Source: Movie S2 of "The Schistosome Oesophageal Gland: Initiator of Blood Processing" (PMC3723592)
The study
The authors examine the esophagus of adult blood flukes (Schistosoma mansoni and S. japonicum), the short tube between the oral cavity and the gut, using light and electron microscopy, live filming and molecular methods, to learn what happens to host blood there.

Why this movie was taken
It is part of the live description of feeding. An adult male S. mansoni, perfused from a mouse 7 weeks after infection, is filmed in a culture well at 37°C after washed mouse erythrocytes (1% suspension) were added and allowed to settle. Inverted microscope, brightfield, no stain or fluorescent marker; grey levels show only transmitted light. Single panel. The head end carries the oral sucker. The white dotted circle was added by the authors to mark the anterior esophagus. "Field#" is a printed image number, not a time. Movies in the study were acquired at 5–16 frames/s; the exact rate here and the scale are not given (objectives 10× to 40×).

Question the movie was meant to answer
How do the oral sucker and the circled part of the esophagus behave when the worm is among erythrocytes, and does their appearance change over time?

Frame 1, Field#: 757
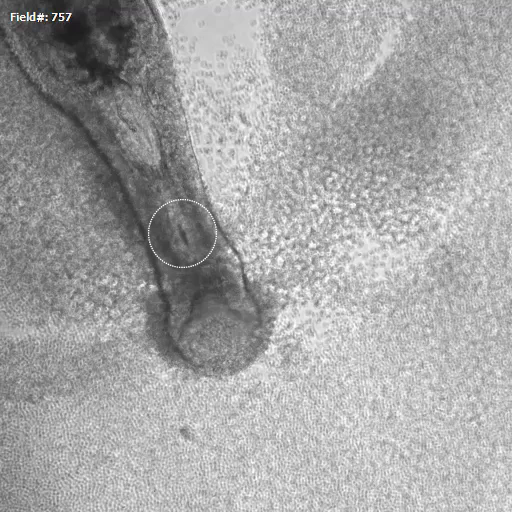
The worm's head end is a muscular feeding pump set among its food. In other recordings of male S. mansoni, the oral sucker grabs erythrocytes in rapid strokes, a bolus builds up in the anterior esophagus, and only then does a wave of peristalsis carry it to the posterior compartment and gut (PMC4133383). The tube is lined by living syncytium, and both compartments are surrounded by gland cells whose secretions begin processing blood before it reaches the gut (PMC4671649). Adding washed mouse erythrocytes without plasma or other blood cells tests how the sucker and anterior esophagus handle red cells alone, and whether repeated intake changes the tube.

At this moment the sucker forms a broad, rounded cup at the tip, and its grainy interior could be erythrocytes inside it or the settled carpet seen through it. The circled anterior esophagus looks nearly closed: its lumen is probably the short, dark longitudinal slit within a paler wall, although that slit could also hold a little dense material. No obvious bolus distends it, so it may be empty or only starting to load; one frame cannot tell. Behind it, a paler, elongated region probably belongs to the posterior esophagus and its gland. Farther back, the gut holds dark material, most likely hemozoin from blood digested earlier, probably in the mouse.

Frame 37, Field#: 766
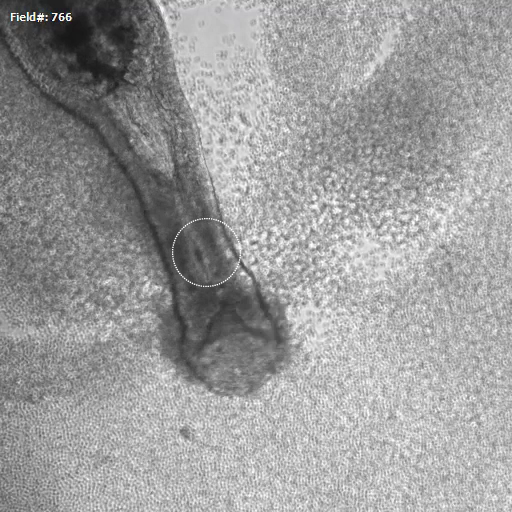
The oral sucker is now cycling rather than holding one shape. It starts as a wide cup, then twice narrows and lengthens while the region between cup and esophagus darkens, and each time broadens again, leaving a paler funnel. Alternating muscle contraction and relaxation in the sucker and oral cavity wall probably drives this, widening the cavity to draw cells in and squeezing it to press them backward. The darkening could be bunched muscle, packed erythrocytes or both, and individual cells cannot be followed inward.

The neck also stretches forward and swings sideways while the dark gut contents stay nearly in place, so the worm is probing as well as pumping. Body-wall muscle probably produces this reach.

The circled anterior esophagus keeps its narrow dark slit through these cycles, with only slight changes and no clear bolus. Sucker movement therefore need not mean a visible swallow each time, though a quick passage could be missed. The slit's persistence fits a nearly closed lumen, but does not exclude retained material.

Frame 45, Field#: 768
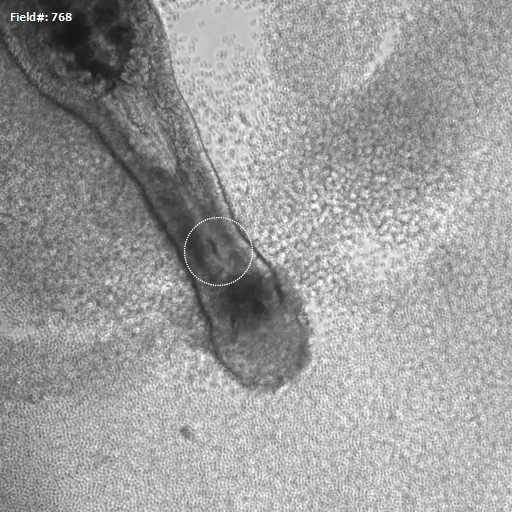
The sucker has begun another squeeze, a repeat of the two before it: dense material or tissue again gathers right up to the mouth of the esophagus. Its wide rim draws in and the cup becomes a narrower, longer hood. The funnel behind it closes as its flaring walls fold toward the midline, leaving a compact dark mass just ahead of the circled region, about as dark as in the earlier squeezes. Circular and radial muscle in the sucker and oral cavity wall could produce this shape change, raising pressure on whatever the cavity holds. The mass may be erythrocytes being packed together, though overlapping contracted muscle would also block light.

The circled esophagus still does not visibly fill. Its dark slit tilts with the neck and stays as narrow as before, with paler, less regular tissue toward its oral end, probably because the adjoining contraction and the neck's continuing sideways swing deform the wall. That fits the start of a swallow or simple passive distortion. A bolus entering next would favor the first; a return to the funnel with an empty tube, the second.

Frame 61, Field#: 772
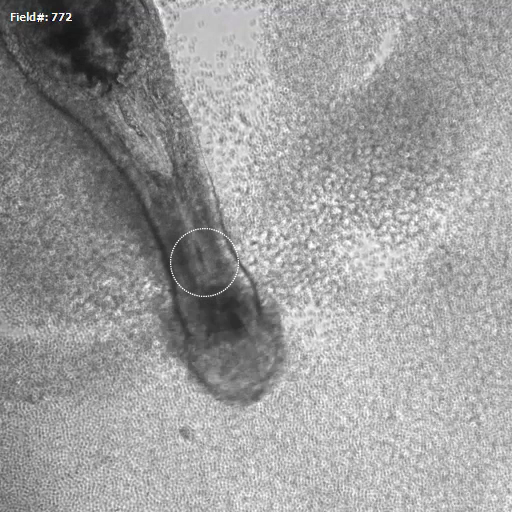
The sucker completes another relax-and-squeeze cycle, again with no visible swallow. It first reopens: the compact dark mass ahead of the esophagus spreads into a broad, grey funnel behind a sharply arched edge, probably the wall of the oral cavity pulled open. The funnel widens through most of the interval, then closes quickly, and the dark mass re-forms close to the mouth of the esophagus. Because this darkening returns in the same place at every squeeze, much of it is probably folded, contracted muscle, although erythrocytes held in the cavity could also be compressed. The lack of filling does not decide this, since each stroke may pass on too few cells to see.

The circled lumen remains a narrow slit throughout and lines up again with the neck's long axis. That favors passive distortion for its earlier tilt, though a small or rapid bolus could go unseen. Meanwhile the head swings back across the neck and reaches forward while the gut contents barely shift, so body-wall muscle keeps the head probing as the sucker pumps.

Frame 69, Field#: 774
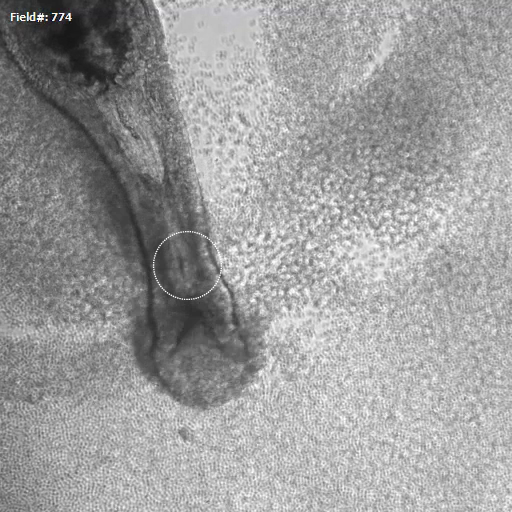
The oral cavity is relaxing out of its squeeze and reopening, and once more nothing visible passes into the esophagus. The compact dark mass first becomes notched from the sucker side. It then separates into two diverging arms that meet just ahead of the circled region, while grainy, paler space spreads between them. The darkness draws out along the cavity's sides rather than moving backward, which supports the view that much of it is folded, contracted wall. Widening the cavity should lower its pressure and draw in surrounding erythrocytes, but the grain could equally be the settled carpet seen through the sucker.

The sucker changes from a long hood to a shorter, broader cup as the neck swings sideways, so reopening and probing proceed together. The circled lumen keeps its thin dark slit, shifting with the neck without widening. The anterior esophagus therefore probably stays nearly closed during this refilling phase, which would limit backflow from the gut, although no flow can be seen to test that.

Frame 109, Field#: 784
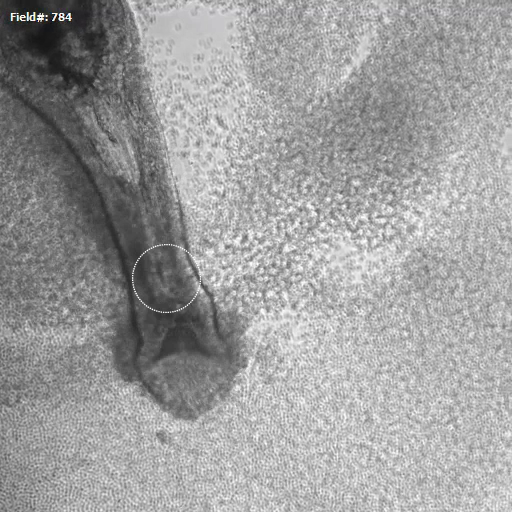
The oral cavity goes through two more full squeezes and is starting a third. From a broad grey funnel it darkens into a sharply bounded triangle and then collapses to a dense mass near the esophagus mouth. It reopens through spreading arms to a funnel, again becomes a triangle, compacts, reopens to a grey arch, and now shows the triangle once more. The triangle tapers toward the esophagus, with its broad side against the grainy sucker and paler bands, probably muscular wall, along its flanks. Because twice it came after the open funnel and just before the dense mass, it most likely marks the start of closing, when the walls move in and anything held in the cavity is concentrated. Erythrocytes, overlapping wall or both could supply its darkness.

The anterior esophagus still shows no distending bolus. Its slit changes slightly in length and sharpness and ends short and faint, which could reflect wall tension, tilt or a little material shifting. Repeated strokes without visible filling fit what is known from other recordings, where many sucker strokes load the anterior esophagus before one peristaltic wave empties it (PMC4133383). The neck leans aside, returns and reaches slightly forward, so probing continues.

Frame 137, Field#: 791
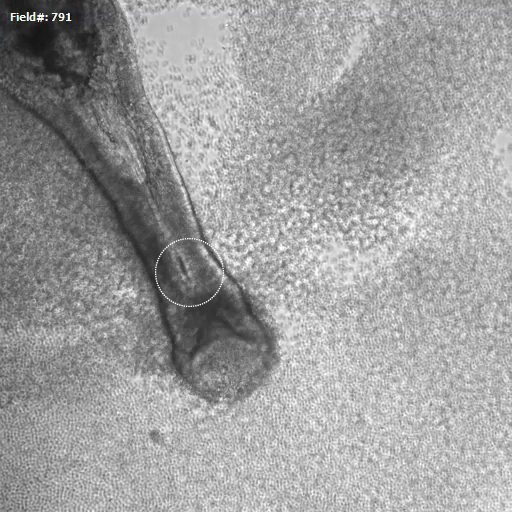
The oral cavity makes two more squeezes, each followed by reopening, while the line of the esophageal lumen becomes clearer. The triangle collapses to a dense mass; two arms spread from it and a dark triangle fills the space between them, sharpening before the cavity compacts again. It then opens to a paler funnel edged by thin dark folds. The dark triangle again comes just before a closure, as expected of the closing stroke. The partly opened cavity was also darker in the first reopening than in the second; erythrocytes held there may have moved on or been expelled, but the head has also turned, so tissue overlap may differ.

In the circled esophagus, the faint slit darkens into a sharp line between pale walls. Because it strengthens through both open and squeezed phases, it does not simply follow the pump stroke. A little material may be collecting in the lumen, or the turning neck may bring it into better alignment or focus. Still no bolus widens the tube.

As the head swings aside, part of the hazy border around it stays behind, so that part was probably disturbed erythrocytes rather than sucker rim.

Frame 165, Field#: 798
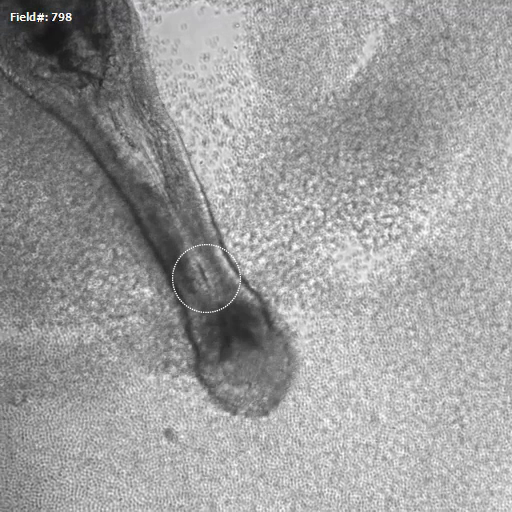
The oral cavity squeezes, reopens and squeezes again, still without a visible swallow. From a wide grey chamber under a low arch, it closes quickly to a dense mass at the esophagus mouth as the sucker lengthens. It reopens more gradually: the mass separates into two diverging arms, then their peak flattens into the low arch as the sucker broadens. The dense mass then re-forms. This repeated order suits alternating contraction and relaxation of the cavity and sucker wall, although the grey zone could be partly wall tissue rather than open space.

The circled slit never widens. It is bold in the first open phase and thinner in the squeeze that follows, but at the next opening it is no bolder than in the next squeeze, so its appearance still does not follow the stroke. Wall tension or tilt could alter it from image to image. Its persistence also fits a little retained material, but shows no clear accumulation.

The neck swings aside and back; because the whole field also shifts, the net sideways movement is small.

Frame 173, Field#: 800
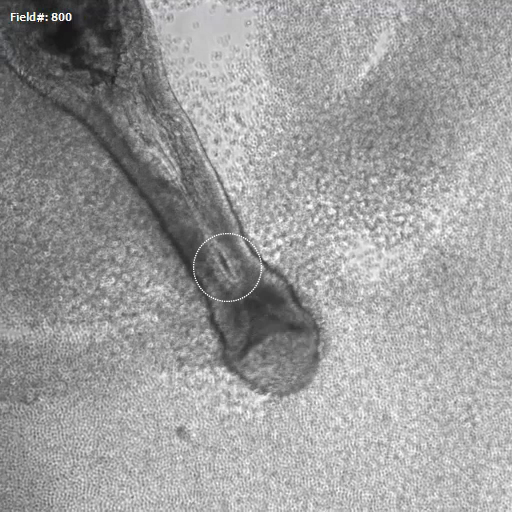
The oral cavity is refilling again, opening in the same order as before. The dense mass at the esophagus mouth splits into two arms, which spread into an arch. The arch then flattens as the cavity behind it becomes a broad grey triangle. The sucker shortens and rounds up at the same time, its tip drawing back from erythrocytes it had covered. Coordinated muscle activity in the sucker and cavity wall probably pulls the chamber open. Whether cells enter cannot be seen, and a dark patch stays beside the esophagus mouth, either folded wall or cells still held there.

In the circled esophagus, the slit becomes darker and longer between paler walls than at any earlier moment, though no wider. It happens as the cavity opens, but earlier openings brought no such change, so this is not a regular effect of the stroke. A trace of material may have entered the lumen; equally, the walls brighten at the same time, so a turn of the neck could have brought the tube into better focus. Still no bolus distends it. The head also swings slightly aside beyond the shift of the whole field.

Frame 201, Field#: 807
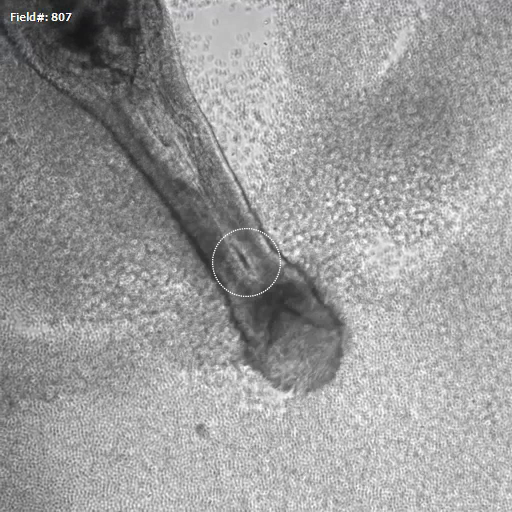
The pump runs two more squeezes, again with no visible swallow. From its open arch, the oral cavity closes to a dense mass as the sucker lengthens. It then reopens in steps, from two arms through a flattening arch to a broad grey chamber, as the sucker shortens and widens. It squeezes again and is now partway open, with the arms meeting in a peak below the esophagus mouth. Closing looks somewhat quicker than refilling, as expected if a brisk contraction alternates with slower opening. A dark patch persists near the esophagus mouth through the open phases, so some wall or retained cells stay bunched there.

The circled slit keeps its recently gained darkness through both complete strokes. It becomes shorter and broken, with pale specks around it, in the second squeeze, then ends longer and darker than before. A state that outlasts the strokes could be a thin column of erythrocytes building up in the lumen, which other recordings lead one to expect, or a lasting change in how the neck lies. The tube does not distend, so any load is small. The head keeps making small swings.

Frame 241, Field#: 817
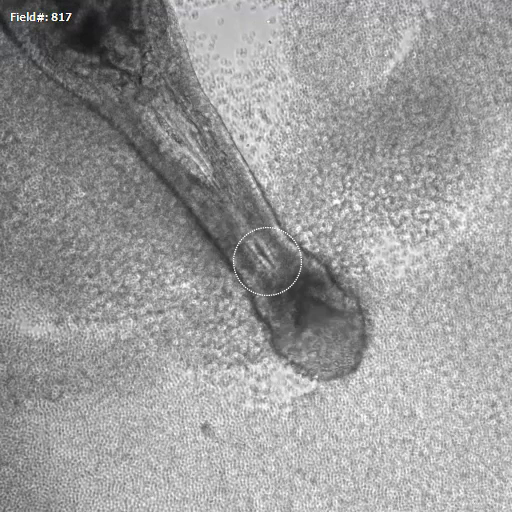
The oral cavity makes two more complete squeezes without a visible swallow and is beginning a third. It widens to a broad arch, closes to a dense mass as the sucker lengthens, and reopens to an arch. A sharply bounded dark triangle follows, the mass forms again, and the cavity reopens as arms meeting in a peak, then as a pale chamber, before a smaller dark triangle appears. The triangle again comes after the open arch and before the dense mass, so it belongs to closing.

The circled slit reaches its longest and darkest state of the film so far, about half as long again as at the start, and stays bold through a full open and closed phase before shortening and thinning between bright wall lines. It hardly widens, so the anterior esophagus is not distended. This rise and fall is slower than the stroke. It could be a small load of cells gathering and then spreading or moving on, but the neck tissue is also sharper than before, so a change of focus or rotation explains it as well; no material is seen travelling backward.

The head swings aside and draws back slightly, beyond the shift of the field, exposing a patch with fewer cells at the sucker's rim. The sucker has probably swept cells away or taken some in there, but uptake itself is not visible.

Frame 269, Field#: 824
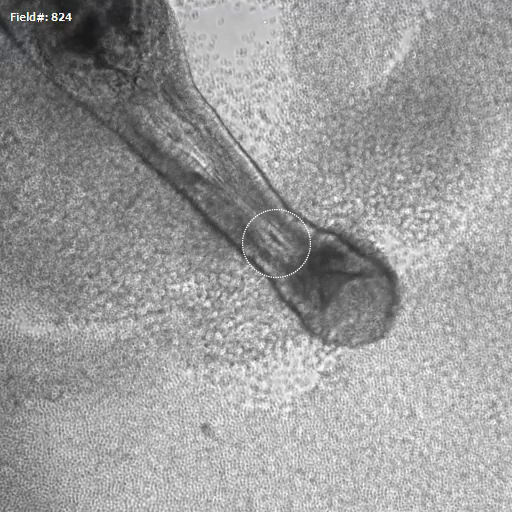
The oral cavity makes two more squeezes in the established order. The small dark triangle gives way to the dense mass at the esophagus mouth, a wide, paler arch opens, and another triangle leads into the second mass. This again places the triangle in the closing stroke, when walls fold inward and anything held in the cavity is concentrated, rather than in a fully open cavity. The cavity is now reopening, its two arms spreading from a peak.

In the circled esophagus, the slit varies only slightly through both strokes, looking sharpest around the open arch and the second triangle. It ends shorter and thinner than it began, as the neck bends. A small load leaving or spreading out would do this, but so would wall shortening, tilt or a poorer view of the bent tube, and no bolus is seen travelling backward.

The neck bends the head well aside while the surrounding cells stay put, uncovering more of the thinned patch. Body-wall muscle is probably moving the sucker over fresh carpet; whether it will settle there or is only probing cannot be told yet.

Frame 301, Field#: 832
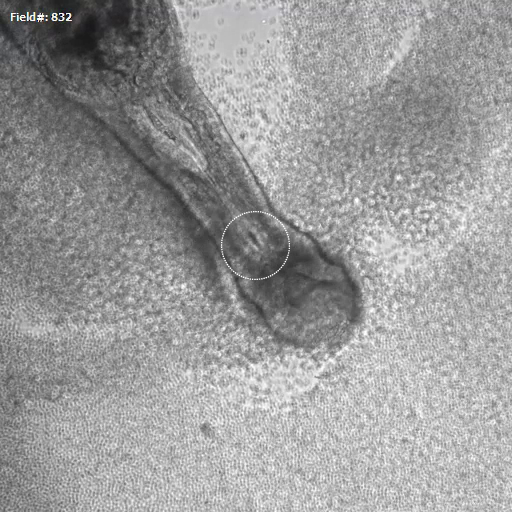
The pump makes two more squeezes while the neck sweeps the head out and back, still with no visible swallow. The oral cavity's spreading arms collapse to a dense mass at the esophagus mouth, reopen to an arch, collapse again as the sucker's contents blur, then open into a broad grey chamber.

In the circled esophagus, the slit is thin as the neck bends through the first squeeze, short and broken early in the second, and short but fairly dark in the final open phase. It stays narrow throughout and belongs to no particular phase of the stroke, so varying wall tension, tilt or a trace of shifting material remain likelier than a swallow with each squeeze.

Farther back, the pale region probably belonging to the posterior esophagus becomes broader and more sharply bordered. Its wall may be relaxing, but a shadow now flanks the neck, so rolling could explain this too. The head ends past its starting position over stationary cells, so the swing was a probing sweep rather than a lasting move to fresh carpet.

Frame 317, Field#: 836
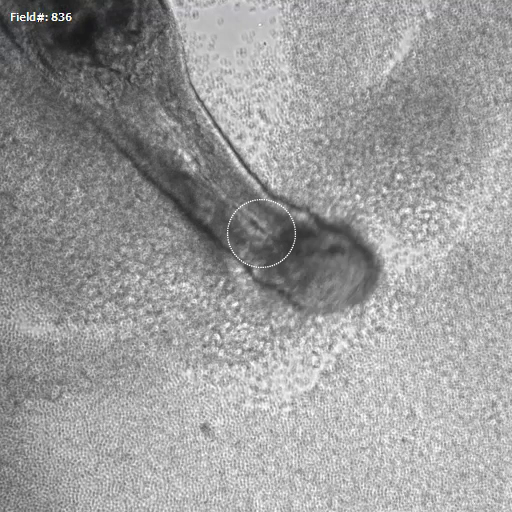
The worm now puts more effort into probing than into a full pump stroke: the neck bends just behind the sucker and carries the head sideways over stationary erythrocytes, fastest at the end, when the sucker blurs. Body-wall muscle shortening on the inner side of the bend probably drives this. Many coarse, loosened cells lie where the sucker had been, so it does not clear everything beneath it, and some of its graininess may have been the carpet seen through it.

The oral cavity loses its clear arch and darkens toward the esophagus mouth, which could be partial closure or wall overlapping as the head turns.

The circled slit is first short and bold, then longer and thinner, then short again along the bent neck. It never distends, so tension and tilt remain likelier than a swallow.

Farther back, the pale, sharply bordered region shrinks to a small bright patch while the neck's edges change contrast. That favors rolling over the wall relaxation I suggested, although contraction there remains possible.

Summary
The male's oral sucker and oral cavity work as a remarkably regular muscular pump while body-wall muscle moves the head through settled erythrocytes. From Field# 757 to 836 the cavity closes about 19 times, once every 4.1 images. In each cycle an open funnel or arch darkens into a triangle, collapses to a dense mass just ahead of the esophagus as the sucker lengthens, then reopens through two spreading arms (open 757, 796, 832; triangle 784, 817; closed 772, 798). Closing looks slightly quicker than reopening. The darkness could come from folded wall, held erythrocytes or both.

The circled anterior esophagus keeps a narrow lumen. Its dark slit does not follow the stroke, but it grows darker and longer from about 799 to 815 and then declines, hardly widening. The head reaches forward, sweeps out and back (824–832), then bends sharply at 836, thinning or disturbing the cell carpet. Dark gut contents, probably hemozoin from earlier meals, barely shift. Uptake and swallowing are plausible, but neither is directly visible.

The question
The movie answers partly. It shows clearly that the sucker pumps and probes repeatedly among erythrocytes. At the study's 5–16 images per second, one stroke per 4.1 images means about 1.2–3.9 strokes per second; the upper end agrees with the roughly four per second reported for male S. mansoni in vitro (PMC4133383), but the exact rate for this film is not given.

The circled esophagus does change over time: its slit is short at 757, faint at 772–784, clearly bolder from 799, longest at 811–812 (about half as long again as at first, with roughly twice the total darkness), and short again by 836. That is a temporary rise, not steady filling. It fits a small load of erythrocytes gathering in the anterior compartment, as reported elsewhere, but the neck's tissue sharpened and the slit's pale walls brightened over the same period, so focus or rotation could produce it. Individual cells cannot be followed, and without a no-erythrocyte comparison nothing proves that the cells cause this behavior.

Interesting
First, many strokes pass without distending the esophagus. This suits the known sequence, in which sucker strokes load an anterior bolus and one peristaltic wave then carries it on (PMC4133383). The study's Movie S3 overlaps this recording from 822 and continues it. Later there, a dark spindle lies in the pale region behind the circle, about twice as wide as the slit ever gets here; the authors' caption describes a bulge of blood passing to the posterior esophagus. This supports the pale region as posterior esophagus and suggests that the present film precedes a swallow. I am confident of the mismatch between strokes and distension, less so of the loading. Faster filming of fluorescently labelled erythrocytes would test it.

Second, the slit's rise at 799–815 spans about four strokes, so it is not a simple pull of the cavity on the tube. Confidence that it is material rather than optics is low. Lumen width and content measured by optical sectioning, with and without erythrocytes, would decide.

Third, the sucker leaves a thinned patch (817) and coarse, loosened cells (836). It may collect, push or loosen cells; a surface effect from oral secretions is only speculation. I am fairly confident of the disturbance. Counting labelled cells before and after each sweep, including those inside the worm, and substituting inert beads would distinguish uptake and mechanical disturbance from chemical effects.

